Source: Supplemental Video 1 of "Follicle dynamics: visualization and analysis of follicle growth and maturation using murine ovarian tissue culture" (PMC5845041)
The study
The authors cut ovaries from 4-week-old female ICR mice into four slices, each about 500 µm thick, and culture them on cell culture inserts for about two weeks. The medium contains serum, FSH (100 mIU/mL) and LH (10 mIU/mL), with periodic tenfold rises in LH to imitate a surge, and is changed every day. They follow individual follicles (an oocyte surrounded by granulosa and theca cells) by imaging.

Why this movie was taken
Most of the study uses one image per day; this movie follows a slice cultured in a similar manner much more often, in an incubator built into the microscope (Keyence BZ-X700). It is a single greyscale transmitted-light view with no fluorescent marker mentioned. The paper states one image every 30 min; the printed clock runs from 0h00m to 327h00m. There is no scale bar in the frames seen, and the times of the LH rises in this movie are not given.

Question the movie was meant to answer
What happens to the slice, its follicles and their oocytes over the culture period, and when?

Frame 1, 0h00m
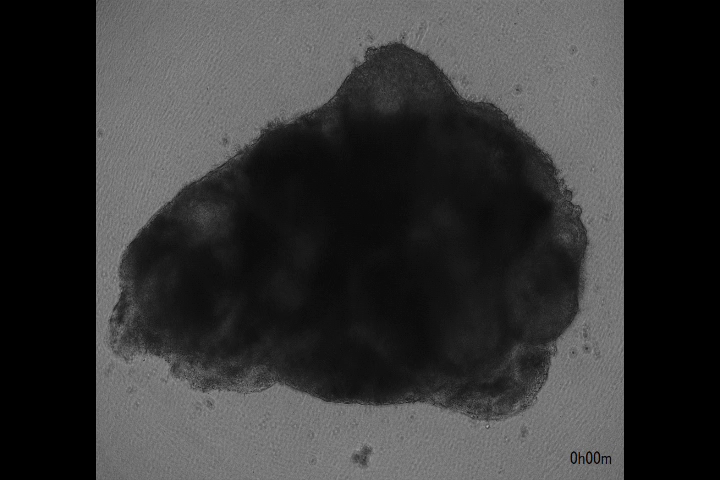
This is a living slice of a four-week-old mouse ovary, a piece of tissue holding follicles at many stages in a stroma of supporting cells. Each follicle encloses one oocyte, which granulosa cells nourish through gap junctions, and a theca layer lies outside. In vivo, LH drives theca cells to make androgen and FSH drives granulosa cells to convert it to estrogen, to divide and, in larger follicles, to form a fluid-filled antrum. An LH surge then triggers cumulus expansion, oocyte meiosis and ovulation. The culture supplies FSH, LH and periodic LH rises but no blood flow, so oxygen and nutrients must diffuse in from the surfaces. The movie asks whether follicles can still grow, and release or lose their oocytes, under those conditions.

At the start the slice is compact and so thick that its core passes almost no light, which hides any follicles and oocytes there; darkness here reports depth and cell density, not death. The rounded, paler bulges along the margin are probably follicles or thin lobes of cortex. The broad dome at the apex holds a paler round centre that could be an oocyte, and the diffuse pale patch near one edge could be a follicle with an antrum, but no outline is sharp enough to settle either. The ragged rim and loose cells nearby fit recent cutting, and no cells have yet spread out from the tissue.

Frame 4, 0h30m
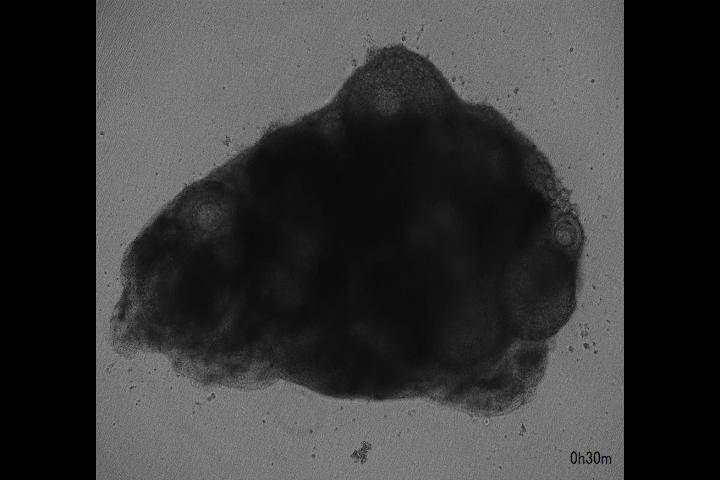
The slice has not measurably grown or reorganised in these 30 minutes, which is far too short for granulosa cells to divide enough to enlarge a follicle. A sharper focal plane now lets its anatomy be read, so the follicles that seem to appear were already there.

The clearest is a small follicle at the margin, where concentric outlines surround a round, paler centre. This is most likely an oocyte within its zona pellucida and a thin granulosa coat, as in an early growing follicle. The small round bodies beside it could be even younger follicles or loose cells. A much larger, dense, rounded follicle bulges next to it, probably with many granulosa layers that hide its oocyte. At the apex, the dome is finely granular around a pale, round body of oocyte size, so it is probably another large follicle with its oocyte in place.

The pale patch I suggested might be an antrum now has a rounded centre within a darker ring, so an oocyte surrounded by granulosa cells is the better reading, though not certain. No cells have visibly migrated out, and no oocyte has been released.

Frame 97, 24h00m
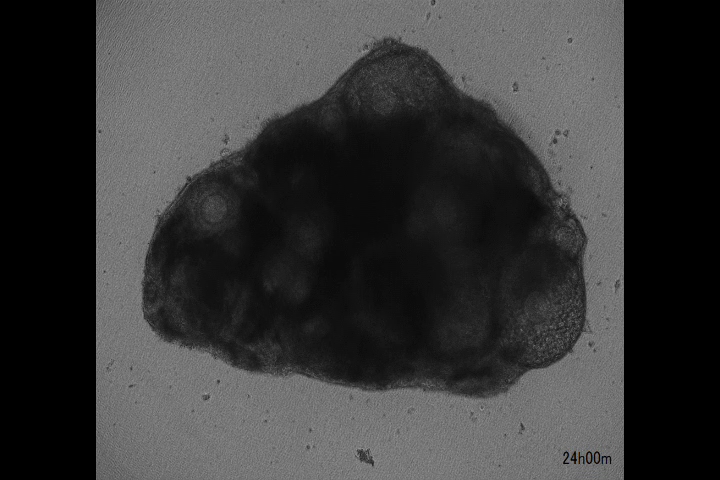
The slice is rounding up and closing its cut edges, as wounded tissue does when surface cells contract and pull together. The ragged lobes draw in gradually, mostly after about 8 h, and by 24 h a smooth, thin-rimmed margin replaces them. Actomyosin tension and spreading of surface or stromal cells over the cut are the probable causes. Cells have not crawled out in any obvious sheet.

The large marginal follicle changes most. From about 8 to 12 h its outer part turns coarsely granular and paler, and the change spreads as the follicle bulges further. Its granulosa cells are probably loosening and rounding apart, through fluid or matrix build-up under gonadotropins, or through early atresia; texture alone cannot separate these.

In the follicle near the opposite edge, a sharp ring around the pale centre now strongly supports an intact oocyte within granulosa cells, with no clear growth. The small marginal follicle has become less distinct, perhaps only because it has tilted or left focus. No oocyte release is visible.

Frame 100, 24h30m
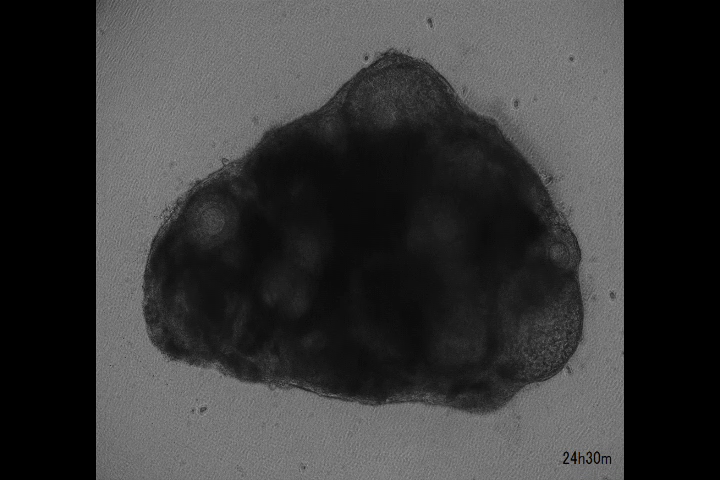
The slice has not visibly grown or reorganised in this half hour. The whole tissue has shifted slightly and much of the loose debris around it has moved or gone, which fits the daily medium change, though the exchange itself is not seen. Fresh medium would renew nutrients and FSH/LH, but any follicle response would take hours. The slice keeps its closed, smooth margin through the disturbance, so the sealed edge is holding.

The small marginal follicle again shows a sharp ring around a pale centre, probably the oocyte. Its earlier fading was therefore a matter of tilt or focus rather than degeneration. The oocyte-bearing follicle near the opposite edge stays intact, its ring only softer with the altered focus. The large granular follicle keeps its bulge and coarse texture, so its granulosa change is neither reversing nor obviously advancing.

At the slice's apex, the large follicle keeps its finely granular dome and pale centre beneath a layered rim. No oocyte has been released.

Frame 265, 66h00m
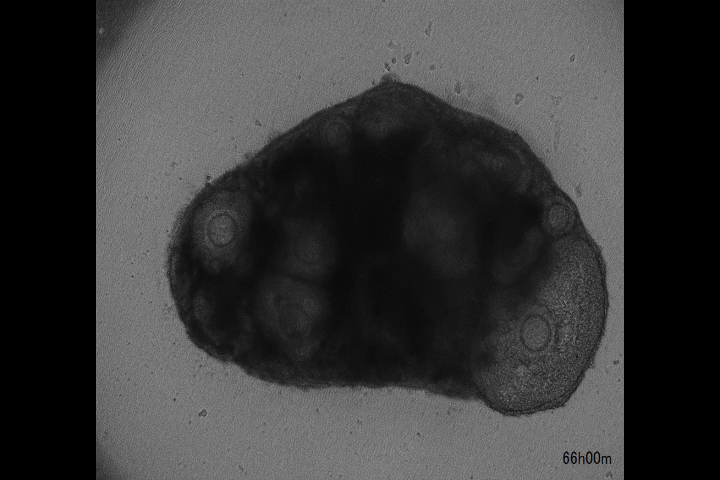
The large marginal follicle is growing. It swells steadily outward past the slice's edge, fastest after about 45 h, while its rim stays smooth and closed. Its oocyte, faintly visible from about 31 to 38 h and sharp by 52 h, lies inside a clear ring that is probably the zona pellucida. That ring keeps its width from 52 to 66 h, so the growth is in the granulosa compartment rather than the oocyte. The granulosa becomes paler and finer-grained, so early atresia, which I left open, now looks less likely. FSH-driven granulosa division, with fluid or matrix uptake, probably drives the expansion, though flattening could add to the apparent area. A small pale patch near the oocyte might be early antral fluid, but no definite cavity has formed.

The follicle near the opposite edge keeps an oocyte of almost constant size within a broadening pale granulosa coat. The small marginal follicle's oocyte looks roughly a fifth wider across its ring by about 50 h, which suggests true oocyte growth, although its early outline is soft. Deeper follicles become discernible as the tissue probably thins or clears. The apical follicle instead flattens and darkens, and its pale centre blurs as the slice draws in, so growth is uneven. No oocyte is released, and meiotic stage cannot be read.

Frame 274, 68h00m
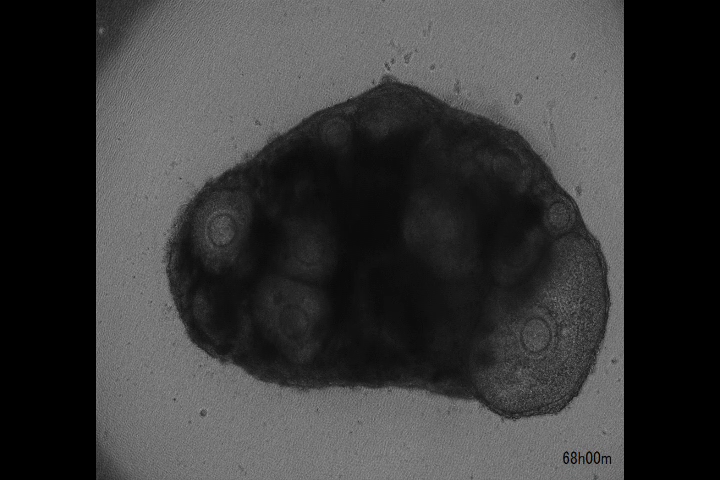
The large marginal follicle is still expanding, but only slightly over these two hours. Its outer wall and oocyte both edge outward while the rest of the slice barely moves, which fits continuation of the earlier slow swelling. Granulosa division is too slow to account for much in this time, so small fluid or matrix uptake, or flattening, probably contributes.

The oocyte stays round and centred in its clear ring, still embedded in granulosa cells, with no sign that the cumulus is expanding or the wall opening. The pale patch I considered as early antral fluid becomes diffuse rather than enlarging, while a small bright spot shows beside the oocyte. This weakens the antrum reading; these may be transient gaps between granulosa cells or focus effects.

The other follicles keep their size. A deeper follicle's oocyte outline and some follicles beneath the opposite margin read more clearly, probably through focus rather than growth. No oocyte is released.

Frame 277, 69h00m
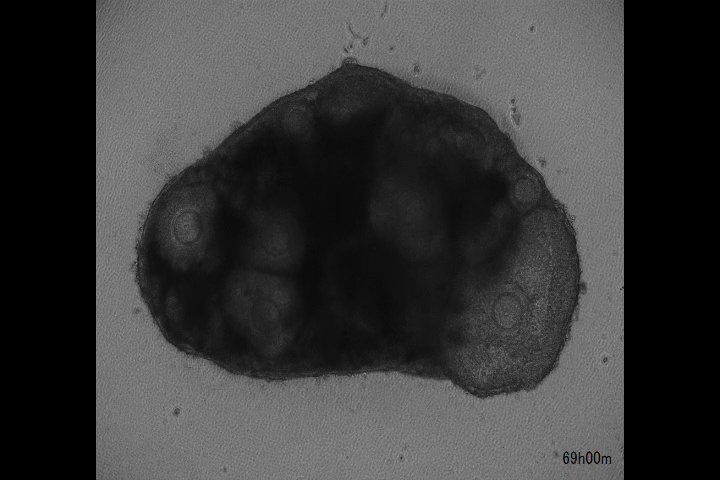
The slice shows no measurable growth or reorganisation in this hour. It has shifted and turned by a few degrees as one rigid piece: its oocytes keep their spacing across the tissue, and much of the debris around it travels with it. That points to the culture insert being moved, probably for a medium change, rather than to cells contracting or crawling. Any response to renewed FSH and LH, or to an LH rise if one was given, would take hours to show.

The large marginal follicle keeps its size, with its oocyte still ringed and embedded in granulosa cells. Its softer wall and duller texture, alongside a crisper, layered rim at the opposite edge, suggest a changed tilt or focal plane rather than granulosa loss. The bright spot beside its oocyte has faded, which supports a focus effect or passing gap over an antrum. The smaller follicles also keep their oocytes through the handling, and none is released.

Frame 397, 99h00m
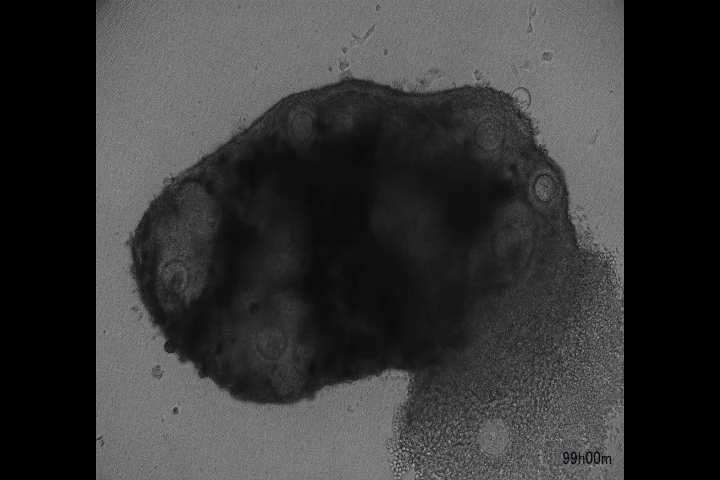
The large marginal follicle has opened and is extruding its oocyte within a spreading mass of granulosa cells, an ovulation-like release. Its outer wall loosens first: rounded cells fringe it by about 78 h and spill farther by 84 h while the oocyte stays inside. Between about 89 and 93 h the oocyte moves outward fastest, and by 99 h it lies beyond the old follicle edge, still embedded in loosened cells.

Wall proteolysis and hyaluronan-rich matrix expansion, as after LH in vivo, could drive this. Mechanical failure of a swollen follicle with a weakened or cut wall is an alternative. Gradual extrusion over many hours, with no clear antrum, differs from normal ovulation. Meiotic maturation cannot be judged.

In the follicle at the opposite edge, the oocyte shifts toward one pole after about 89 h and looks irregular, so that follicle may be reorganising or its oocyte degenerating. Smaller follicles keep their oocytes. A small round body appears outside the rim by 93 h; it could be a bleb or a small oocyte.

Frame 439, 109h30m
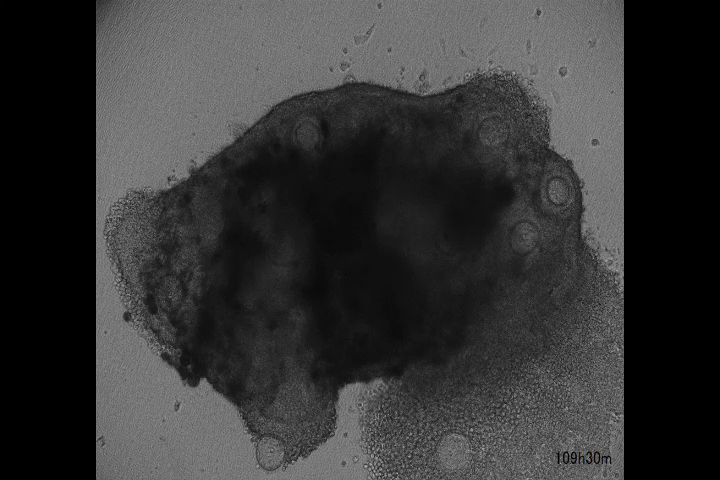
A second follicle, in the margin beside the first release, is now extruding its oocyte. The oocyte creeps toward the rim until about 104 h, then moves faster, reaching the bulging wall as an oval by 105h30m and lying round at the outer edge by 108 h. This brief deformation suggests that it is squeezed passively through a tight opening by pressure or expanding granulosa and matrix behind it. Unlike the first oocyte, it has few cells on its outer side.

A deeper follicle beside the first release also seems to open. Its dark wall thins from about 97 h and is lost by about 105 h; its oocyte then lies sharp and round, shifted slightly outward, in loosened cells continuous with the first release. This could be rupture into that mass or clearing of overlying tissue.

Two other follicles also spill rounded granulosa cells. The one at the far margin does so from about 104 h, while its oocyte turns irregular and indistinct among dark clumps, so it may be degenerating or merely overlain. The follicle near the upper corner keeps its oocyte. Such clustered openings fit a shared hormonal trigger, perhaps an LH rise, but swelling to a common mechanical limit remains possible.

The first release's granulosa cells keep spreading and carry their oocyte sideways. The small body outside the rim is gone by about 103 h, so its identity remains unresolved.

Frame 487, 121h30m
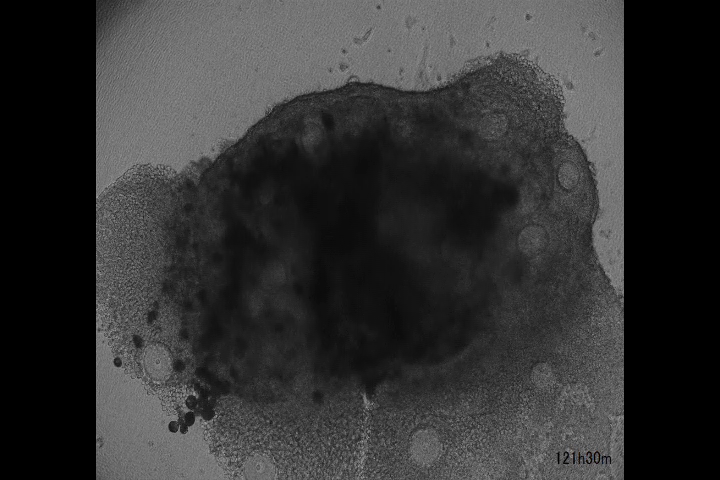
The far-margin follicle is now expelling its oocyte, so that oocyte was overlain rather than lost. It is a blurred oval among dark clumps until about 117h30m, then moves more than its own diameter outward by 119 h and slows near the edge of the spilled cells. This abrupt step suggests accumulated pressure overcoming a local constraint. A small central ring and dot could be a germinal vesicle with its nucleolus, which would mean meiosis had not resumed, but the image cannot settle this.

Granulosa from the first two releases spreads until the masses meet at about 113–115 h. They then abut along a persistent seam rather than visibly mixing, as two crowded sheets might. Their spread probably combines migration and matrix expansion. The second oocyte has gained cells on its outer side.

Dark spheres, possibly dying or lipid-laden cells, are pushed out beside the third oocyte. The upper-corner follicle keeps its oocyte as its granulosa spreads; its neighbour, the small marginal follicle seen on the first day, bulges and its oocyte becomes more oval.

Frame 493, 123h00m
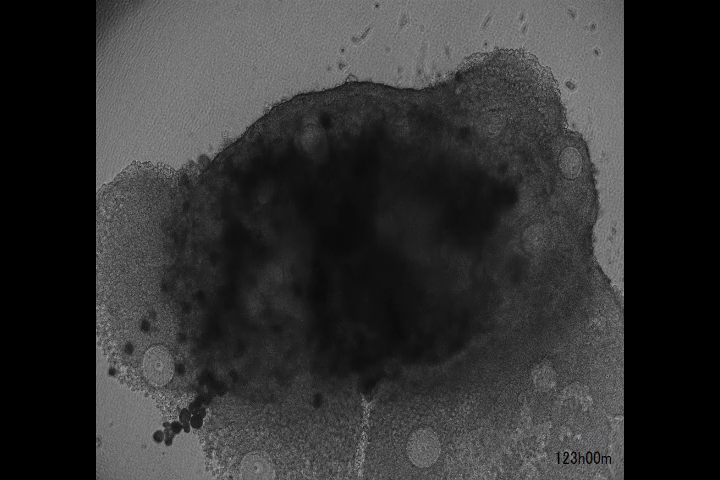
The small marginal follicle of the first day, beside the upper corner, is now moving its oocyte along the margin toward its neighbour's spilled granulosa. The oocyte travels about half its diameter, mostly after 122 h, and its follicle's bulge rises with it. Pressure from expanding granulosa or matrix probably pushes it. It remains inside a thin wall, so this is not yet release. That so small a follicle reaches this point suggests that it has grown in culture. The upper-corner oocyte fades, more likely through overlying cells or focus than loss, since the granulosa around it still spreads.

The third oocyte has nearly stopped, while the dark spheres around it drift outward and their chain extends beyond the rim. Its surrounding cells therefore flow past it, and the expulsion phase seems over. Its central ring and dot persist, and an earlier-released oocyte near the frame edge shows a similar pair. This strengthens the germinal vesicle reading: in mice that nucleus normally breaks down within hours of an LH surge, so release may have occurred without meiotic resumption.

The seam between the first two granulosa masses persists.

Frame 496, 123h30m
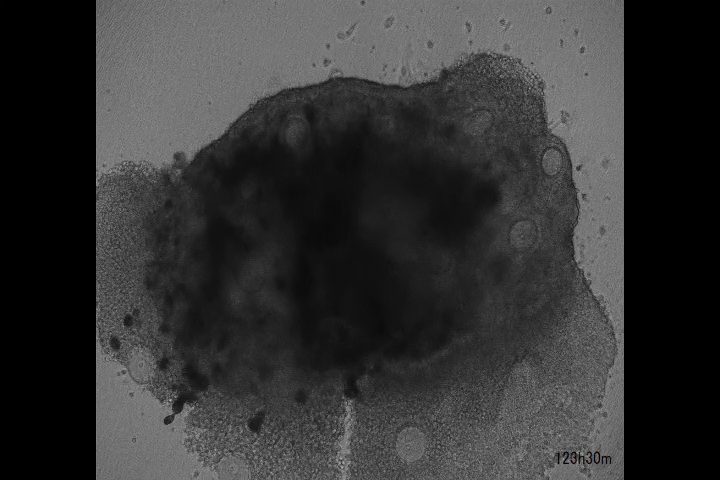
The slice is being handled rather than reorganising itself. It has shifted sideways almost as one piece, with its oocytes moving together, while debris is redistributed. A medium change is the likely cause, and any response to fresh hormones would come later.

Most of the dark spheres hanging beyond the third oocyte are gone, and a clump now lies on the neighbouring granulosa. They were therefore loosely attached, which fits shed or dying cells, though their content remains unknown. The third oocyte stays in place, and the seam between the granulosa masses persists, so these sheets are more firmly anchored.

The upper-corner oocyte is visible again, confirming that its fading was not loss. Its neighbour's oocyte remains oval inside a closed, layered wall, with no clear further advance. The oocyte of the deep follicle that lost its wall by about 105 h now shows a sharp ring and a faint central spot, possibly a germinal vesicle. A pale oval within the first release's spread mass becomes indistinct; changed focus could explain this, so I cannot call it lost.

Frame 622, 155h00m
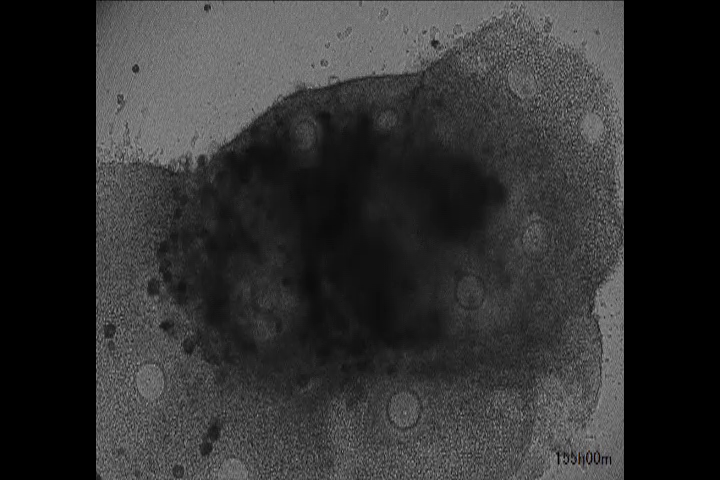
The pair of follicles at the upper corner has opened, and both now have an oocyte out in spreading granulosa. The small marginal follicle's wall gives way by 129 h, when rounded cells bulge beyond its oocyte. A second oocyte, most likely the upper-corner one, shows in the spill from about 134 h, elongated as if squeezed. By about 144 h their granulosa has merged into one sheet. The small follicle's oocyte then drifts outward, while the upper-corner one slides sideways along the margin. These openings begin within hours of the handling at 123h30m. In isolated mouse follicles eggs leave about 12.6 h after hCG (PMC11567896), so a fresh LH rise would fit, but the first oocyte was already moving before it, and slower swelling remains possible.

The earlier masses also keep spreading, probably by migration with some division. The third oocyte, once at the edge, is engulfed by 129 h, and dark spheres scatter through the sheet. The seam I compared to two abutting sheets fades after about 139 h to a diffuse band, so that barrier was temporary.

The third oocyte keeps its central ring and dot. If this marks a germinal vesicle, meiosis remains arrested about a day and a half after release. Another deep oocyte becomes visible and creeps outward by most of its diameter, still enclosed.

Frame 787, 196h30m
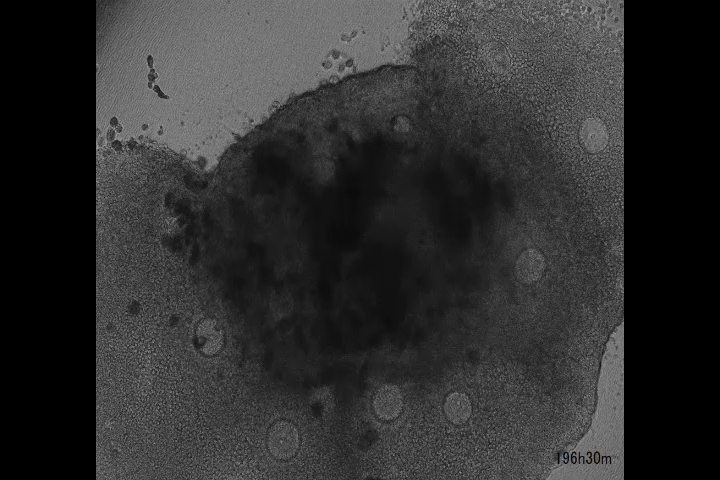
Another deep follicle has delivered its oocyte into the granulosa sheet beyond the slice's lower margin. The oocyte creeps until about 168 h, then travels more than two of its diameters by 176 h and slows. This burst resembles the third release and again suggests built-up pressure overcoming a constraint, although its opening is hidden. A later LH rise is possible, but no trigger is visible.

Spreading now gives way partly to convergence. The upper-corner granulosa still expands, and the looser gaps between lobes fill in, but released oocytes on both sides of the old seam are carried toward it or the slice, and the upper-corner oocyte drifts about a diameter back toward the apex and dims. The seam itself darkens, as crowding would produce. Crawling stromal or theca-like cells that contract the sheet are a likely cause, perhaps also gathering the dark spheres into the notch beside the slice.

A dark sphere overlies the third oocyte from about 180 h; it need not be inside. The second oocyte shows an off-centre ring and dot that moves with it from about 192 h. If this is a germinal vesicle, that nucleus has persisted more than three days after release. One enclosed upper oocyte sinks inward and fades, through burial or degeneration.

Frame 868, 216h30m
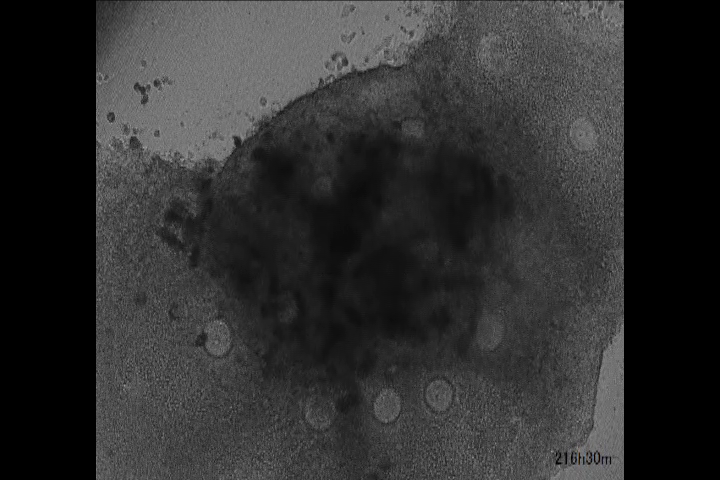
The spread granulosa sheet is now mostly contracting rather than expanding, and it drags released oocytes inward. Two of them approach the darkened seam from opposite sides while the oocyte between them hardly moves, as expected if tension converges there. A third, from the deep follicle that lost its wall at about 97–105 h, creeps beside the slice until about 206 h, then accelerates along its flank and dims as denser tissue overlaps it. Its path runs tangentially toward the gathering oocytes rather than into the slice, so crawling, contractile stromal or theca-like cells explain it better than follicular pressure.

The dark sphere that overlay one oocyte ends up at its edge as the oocyte shifts, supporting my view that it lay outside. Another briefly crosses the oocyte nearing the seam. At least two released oocytes show a central dot, which could be a nucleolus in a persistent germinal vesicle.

The notch fills partly, and small round bodies, perhaps blebs or shed cells, fringe it. A deeper upper oocyte's outline reappears, so burial or focus may explain the earlier fading. The one nearest the apex becomes flattened, through compression or degeneration. No new release is visible.

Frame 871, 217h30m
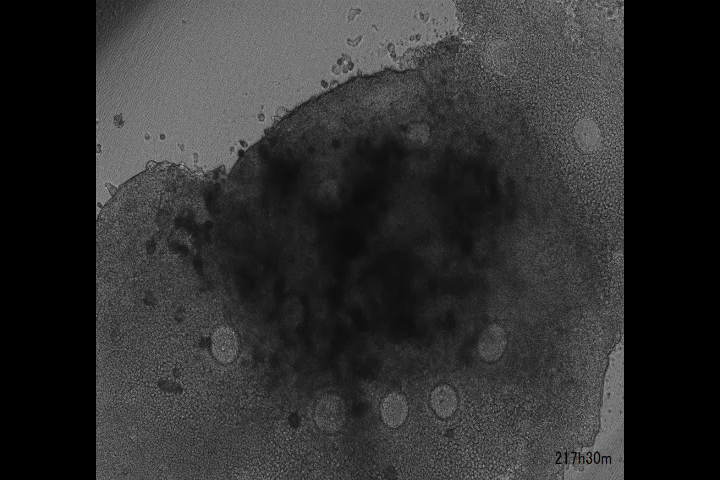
The slice has been handled again rather than reorganised. It shifts almost as one piece, with its oocytes keeping their spacing to within a fraction of their diameter, and several dark clumps turn up at new places on the sheet. This fits a medium change, and any response to fresh hormones would come later.

Beside the notch, the sheet's outer corner recedes by about two oocyte diameters, and its fuzzy fringe gives way to a smooth, curved edge. Loose, shed cells were probably washed off, though quick recoil of a weakly attached, tensed edge is possible. The few clear, rounded bulges left on this edge look like blebs. The opposite free edge only shifts with the tissue, so it is better anchored.

With sharper focus, the sheet resolves into closely packed, rounded cells, as expected of granulosa. The oocyte dimmed beside the slice regains its outline, so it remains intact. One outer oocyte's central dot is no longer readable while others keep theirs, so its disappearance cannot be taken as nuclear breakdown.

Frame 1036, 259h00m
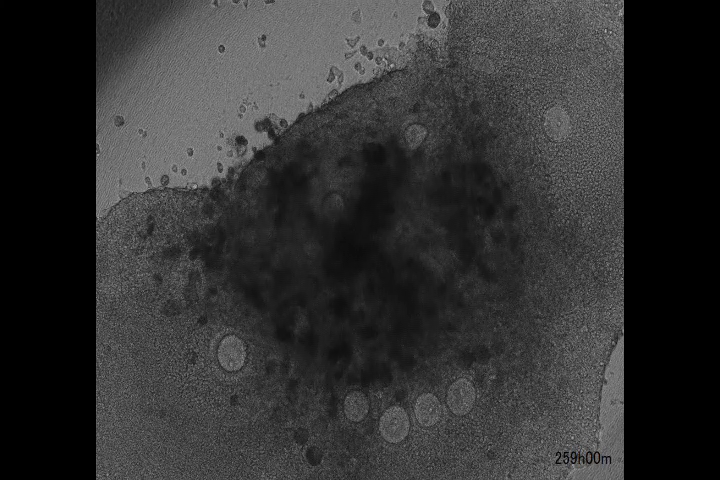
The granulosa sheet is still contracting, now gathering four released oocytes into a close arc around the old seam. The one on the slice's flank moves about two diameters, fastest before about 224 h, emerges clear of the dense tissue and joins the cluster. Its neighbours close in from both sides, while the middle oocyte is displaced outward, as crowding would do. The oocyte released by the small marginal follicle also shifts inward by roughly a diameter, and the upper-corner oocyte fades beneath the sheet. This fits tension across a connected sheet, though the contractile cells remain unidentified.

Dark spheres multiply along the slice's flanks and free edge, mainly after 231 h, suggesting shedding of dying or lipid-laden cells from a deteriorating core. The notch corner flattens and recedes.

The seam-side oocyte looks smaller by 252 h, and the enclosed apical one is angular, so both may be degenerating, although focus contributes. No new release is visible.

